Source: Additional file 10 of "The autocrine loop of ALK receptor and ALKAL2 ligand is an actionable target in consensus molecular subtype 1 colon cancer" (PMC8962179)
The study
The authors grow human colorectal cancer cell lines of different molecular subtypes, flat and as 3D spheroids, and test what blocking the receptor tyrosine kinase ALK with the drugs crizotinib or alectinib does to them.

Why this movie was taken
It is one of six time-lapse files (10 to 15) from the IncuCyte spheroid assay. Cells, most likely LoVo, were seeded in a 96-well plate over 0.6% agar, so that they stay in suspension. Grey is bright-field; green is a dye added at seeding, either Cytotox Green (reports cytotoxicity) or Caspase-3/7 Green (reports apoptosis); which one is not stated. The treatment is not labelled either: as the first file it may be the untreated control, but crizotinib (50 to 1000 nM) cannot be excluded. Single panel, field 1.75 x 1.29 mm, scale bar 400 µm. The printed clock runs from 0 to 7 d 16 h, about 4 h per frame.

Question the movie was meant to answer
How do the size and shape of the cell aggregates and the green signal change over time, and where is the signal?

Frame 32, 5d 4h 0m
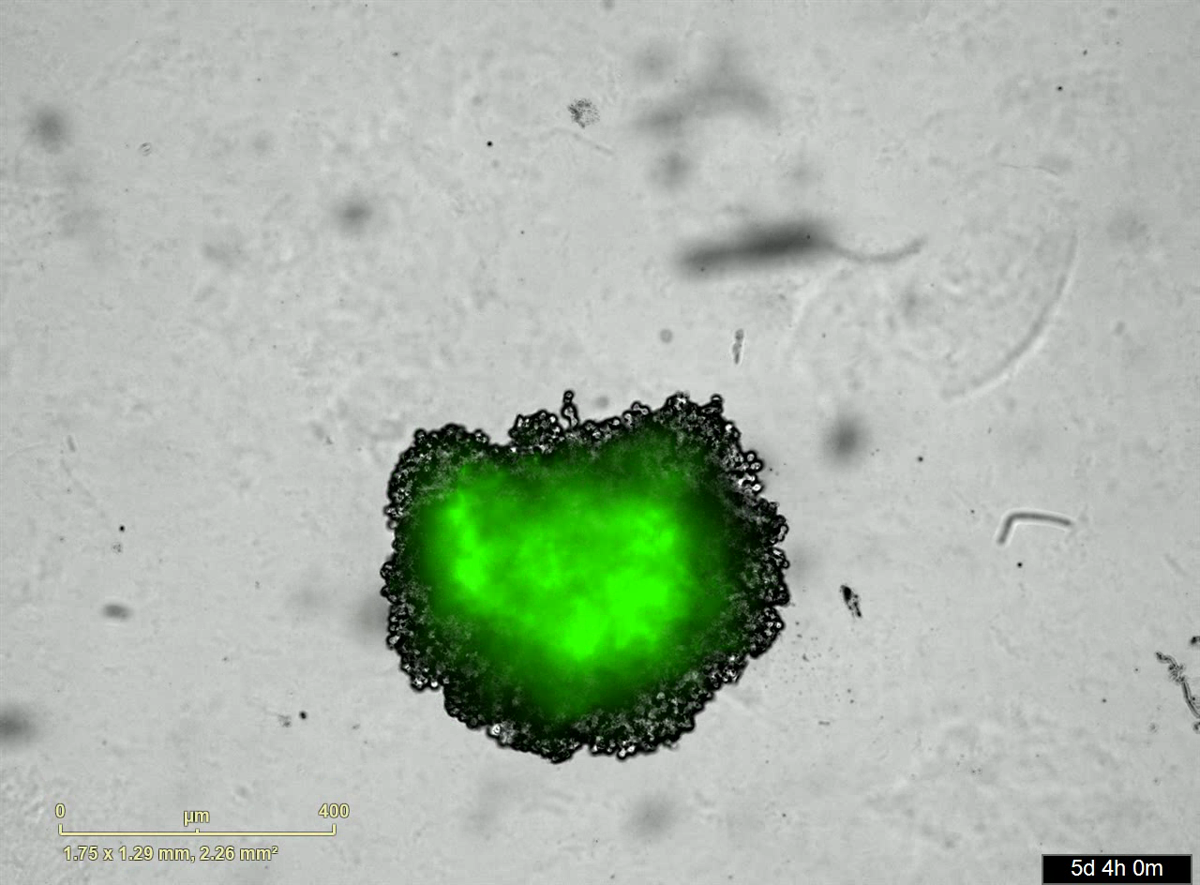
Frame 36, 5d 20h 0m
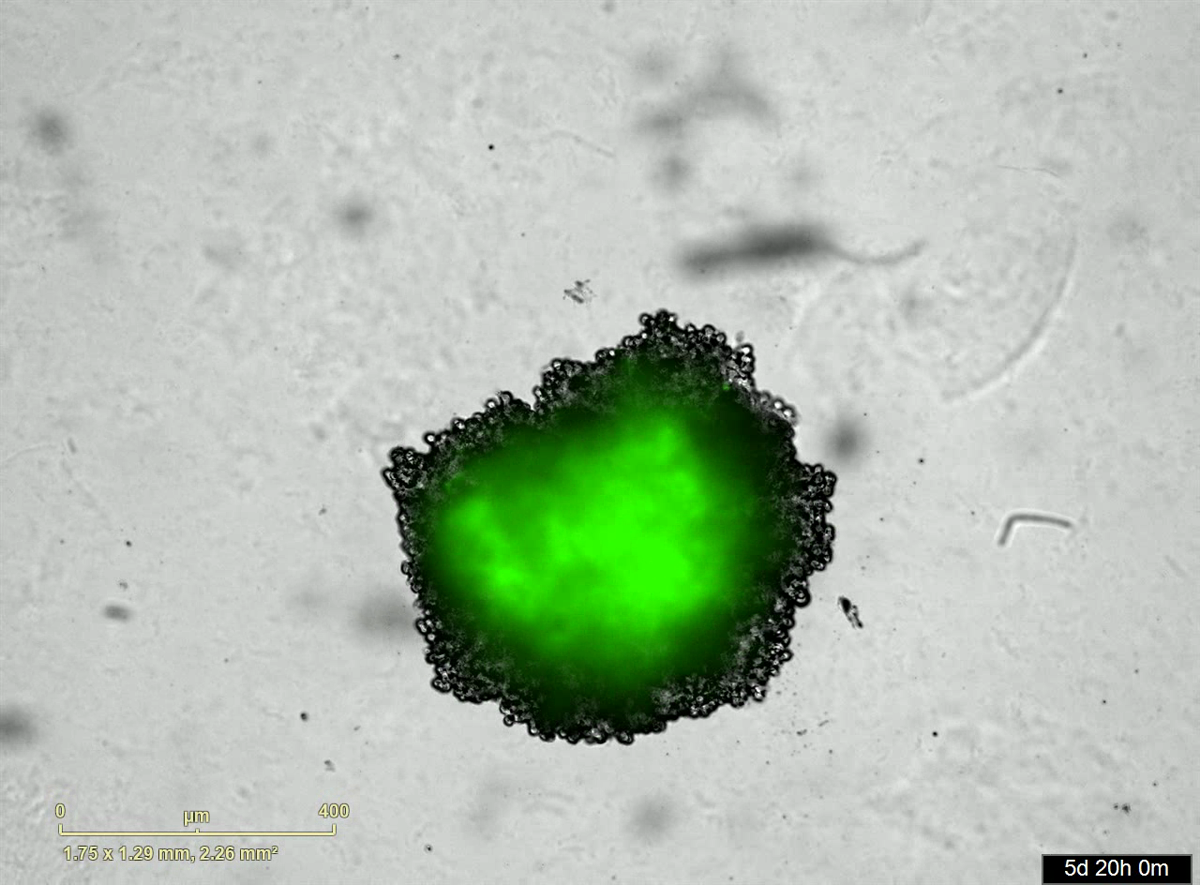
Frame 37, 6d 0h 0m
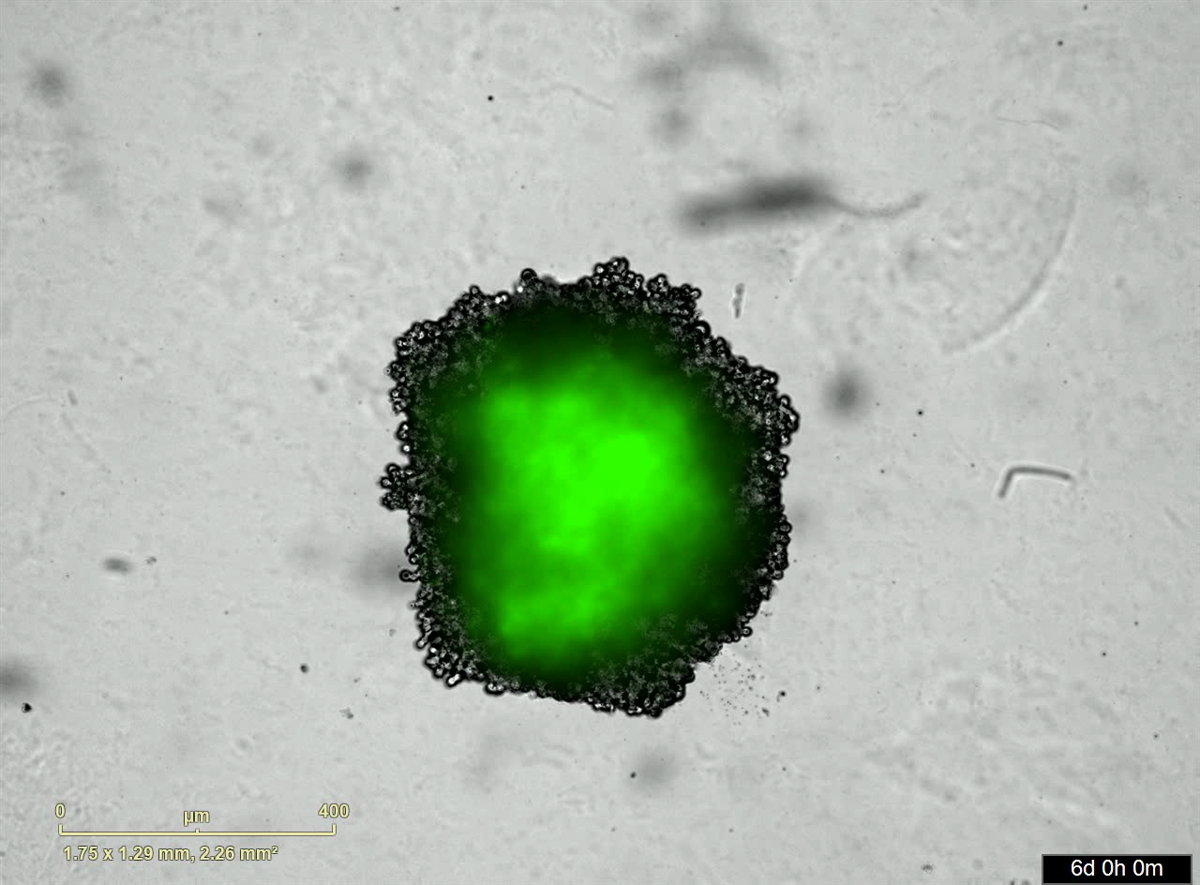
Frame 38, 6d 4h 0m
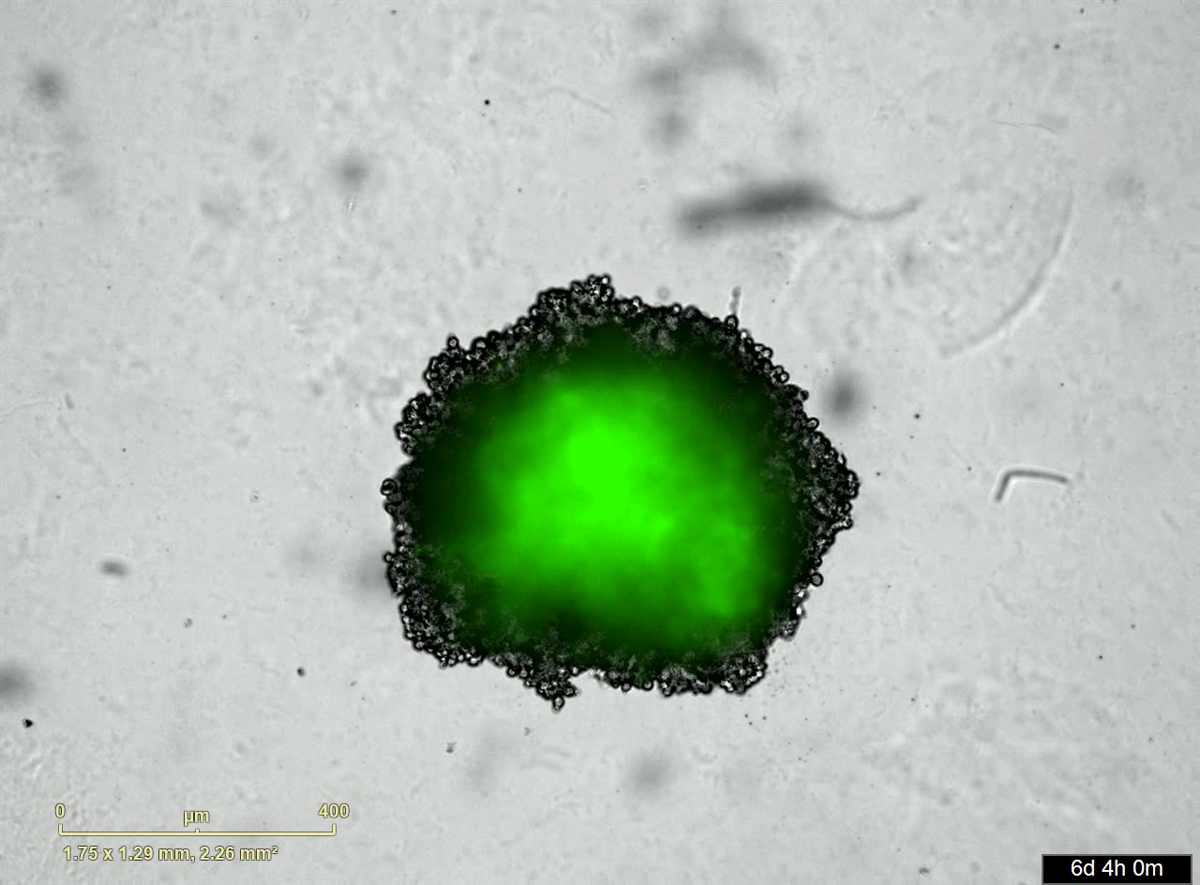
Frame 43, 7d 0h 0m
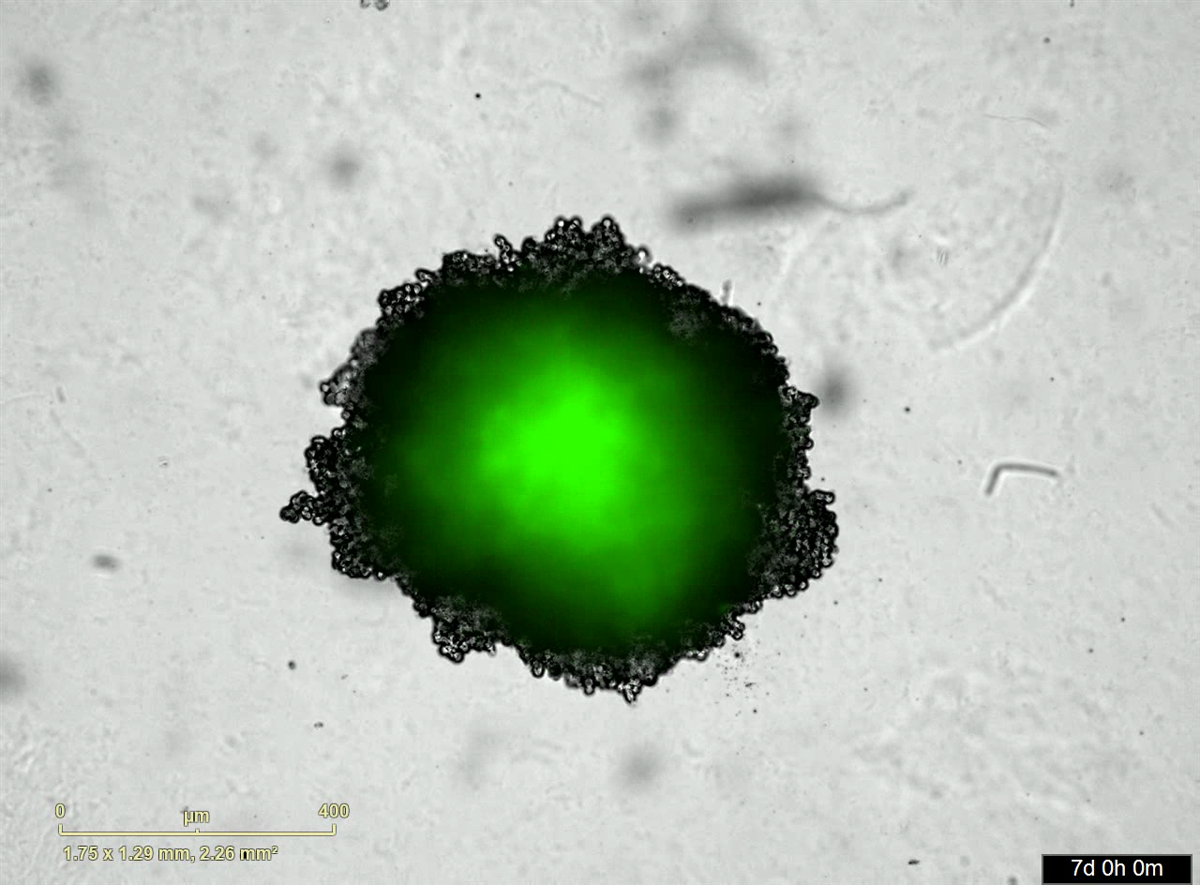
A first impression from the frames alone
The dye-negative shell thickens while the dye-positive zone stalls, the reverse of a simple diffusion-limited core. Seen: until about 4d 4h the bright area and the outline grow in step and the low-signal margin keeps its width. From 5d 4h the margin broadens. From about 6d the total signal is nearly level and the brightest area contracts, while the outline grows from 0.31 to 0.41 mm². Established: when supply limits survival, the living shell tends to keep a roughly constant thickness and the dead core widens as the spheroid grows. Inference: the positive zone may be largely a fixed early cohort of dead cells around which new tissue grows, with little new core death or with starved cells turning quiescent. Alternatives are dye exhaustion (added once, at seeding), poor dye penetration into compact tissue, loss of old signal, or living tissue scattering and hiding the core.

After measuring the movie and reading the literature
Living rim thickens around a stalled dead centre
In one probably untreated clump of colon cancer cells the green death signal levelled off around day 6 while dark tissue kept being added outside it, which looks mostly like earlier dead cells being buried and blurred rather than a breach of the usual starvation rule.

What the finding needs most, sections or fresh dye at day 6, cannot be had from these files; burial and cause of death are inferred. The clump is very probably an untreated LoVo control: it matches the control panels of Fig. 3C and, with file 13, is one of 2 of 6 movies whose aggregate grows large.

The observation holds. From 3d 4h to 4d 4h the outline advanced 39 µm per day and the dark margin only 4. The margin then widened, from 52 µm at 4d 4h to 70 at 5d 4h, 86 at 6d and 127 at 7d 16h, as the outline grew from 0.175 to 0.416 mm². Displayed, clipped green was level after 5d 20h. The broadening begins about a day earlier than reported.

The contraction of the brightest area is different. Green texture roughly halved after 5d 20h while cells at the rim lost about 14% of their sharpness. Taking the 5d 20h pattern, rotating it and blurring it by 50 µm halves the mismatch with day 7, and resizing by 15% or more is worse. The same blur roughly predicts the areas at five brightness levels, but the very centre is brighter than predicted, so some new signal there is possible. Smaller size changes are not excluded.

File 13 is the most useful comparison. It stalls earlier, its shell reaching about 170 µm near 6d 16h; then the core expands, total green rises from 7.5 to 13.5 and the shell shrinks to 154 µm. That resembles the ordinary sequence in which a rim thickens up to its supply limit and only then does a dead core widen, but it is one well. Colorectal spheroids elsewhere show caspase-positive cores above about 500 µm diameter. Here green is already central at about 320 µm, so part of it probably dates from seeding; early core death in untreated spheroids has been seen before.

The reader's early cohort with new tissue around it is partly supported; 'the reverse of a diffusion-limited core' is not, since the shell had probably not reached its limit. Against a fixed cohort, the core gained signal until 5d 20h. And if file 10 carries the caspase dye and file 13 the membrane dye, as Fig. 3E-F suggest, movie 10 could be blind to later necrosis, and exhaustion of its dye stays open.

The paper does not describe this; its plots stop at 104-108 h.

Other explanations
Pure optics (scatter and defocus hide a core that is really widening): 20%. For: texture loss, blur fit, excess brightness at the centre. Against: total light held within about 4% while radius grew 19%; file 13 shows a widening core through a larger aggregate.
Dye exhaustion, or an apoptosis-only dye blind to later starvation death: 18%. For: dye added once at seeding; plateau in total. File 10 is probably Caspase-3/7 and file 13 probably Cytotox: file 13 starts with bright single cells, and the Cytotox control trace in Fig. 3E starts high and falls whereas the caspase trace in 3F starts low. Dye identity is inferred. Against as sole cause: file 13 also stalls, then rises 1.8-fold; but if its dye differs, that does not rule out exhaustion in file 10.
Poor dye penetration into compact tissue: 3%. Against: it predicts a labelled rim and an unlabelled centre; a Sytox dye reached spheroid cores in PMC7140689.
Quiescence in place of death as main cause: 2%; untestable here.
Display artefact or drift alone: 2%; widening holds at fixed levels and with two width measures.

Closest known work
Nearest: PMC8786869 (opened, passages), which tests Greenspan's three-phase model on over 1000 spheroids; the necrotic region appears only beyond a critical radius. Same: a living layer thickens with size before the necrotic phase. Differs: no dead cohort already at the centre.
PMC5352092 (opened, passages): colorectal HT29 spheroids show cleaved caspase-3 cores above about 500 µm diameter, none in smaller stages. Same: tumour type and a size threshold near ours (about 630 µm at 6d). Differs: our green is already central at about 320 µm.
PMC7140689 (opened, passages): control spheroids show core death at day 1 and day 10, and a Sytox dye penetrates. Same: an early dead core. Differs: no shell time course; those authors suggest hypoxia.
PMC8741212 (title and abstract only): limiting structure of spheroids.
Left as new: only a time course, in 2 wells, of a thickening rim around an early death signal in LoVo aggregates.

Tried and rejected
Texture and half-maximum measures as independent proof of core size: rejected, because the half-maximum rides on a clipped peak. Blur from frame 26 to explain frames 32 and 36: rejected, total rises 8.1 to 12.4 and fit error barely improves (0.027 to 0.024; 0.046 to 0.042), so the early widening is not optical alone. Core resized by 15% or 30% in movie 10 after frame 36: fits worse. File 13 as a clean stall: not so, its >100 area rose slightly (0.047 to 0.058 mm², frames 26 to 37) while the >50 area fell, and its outline dips at about 5d 20h, probably segmentation (a check plot). A first segmentation script returned nothing and was rerun.

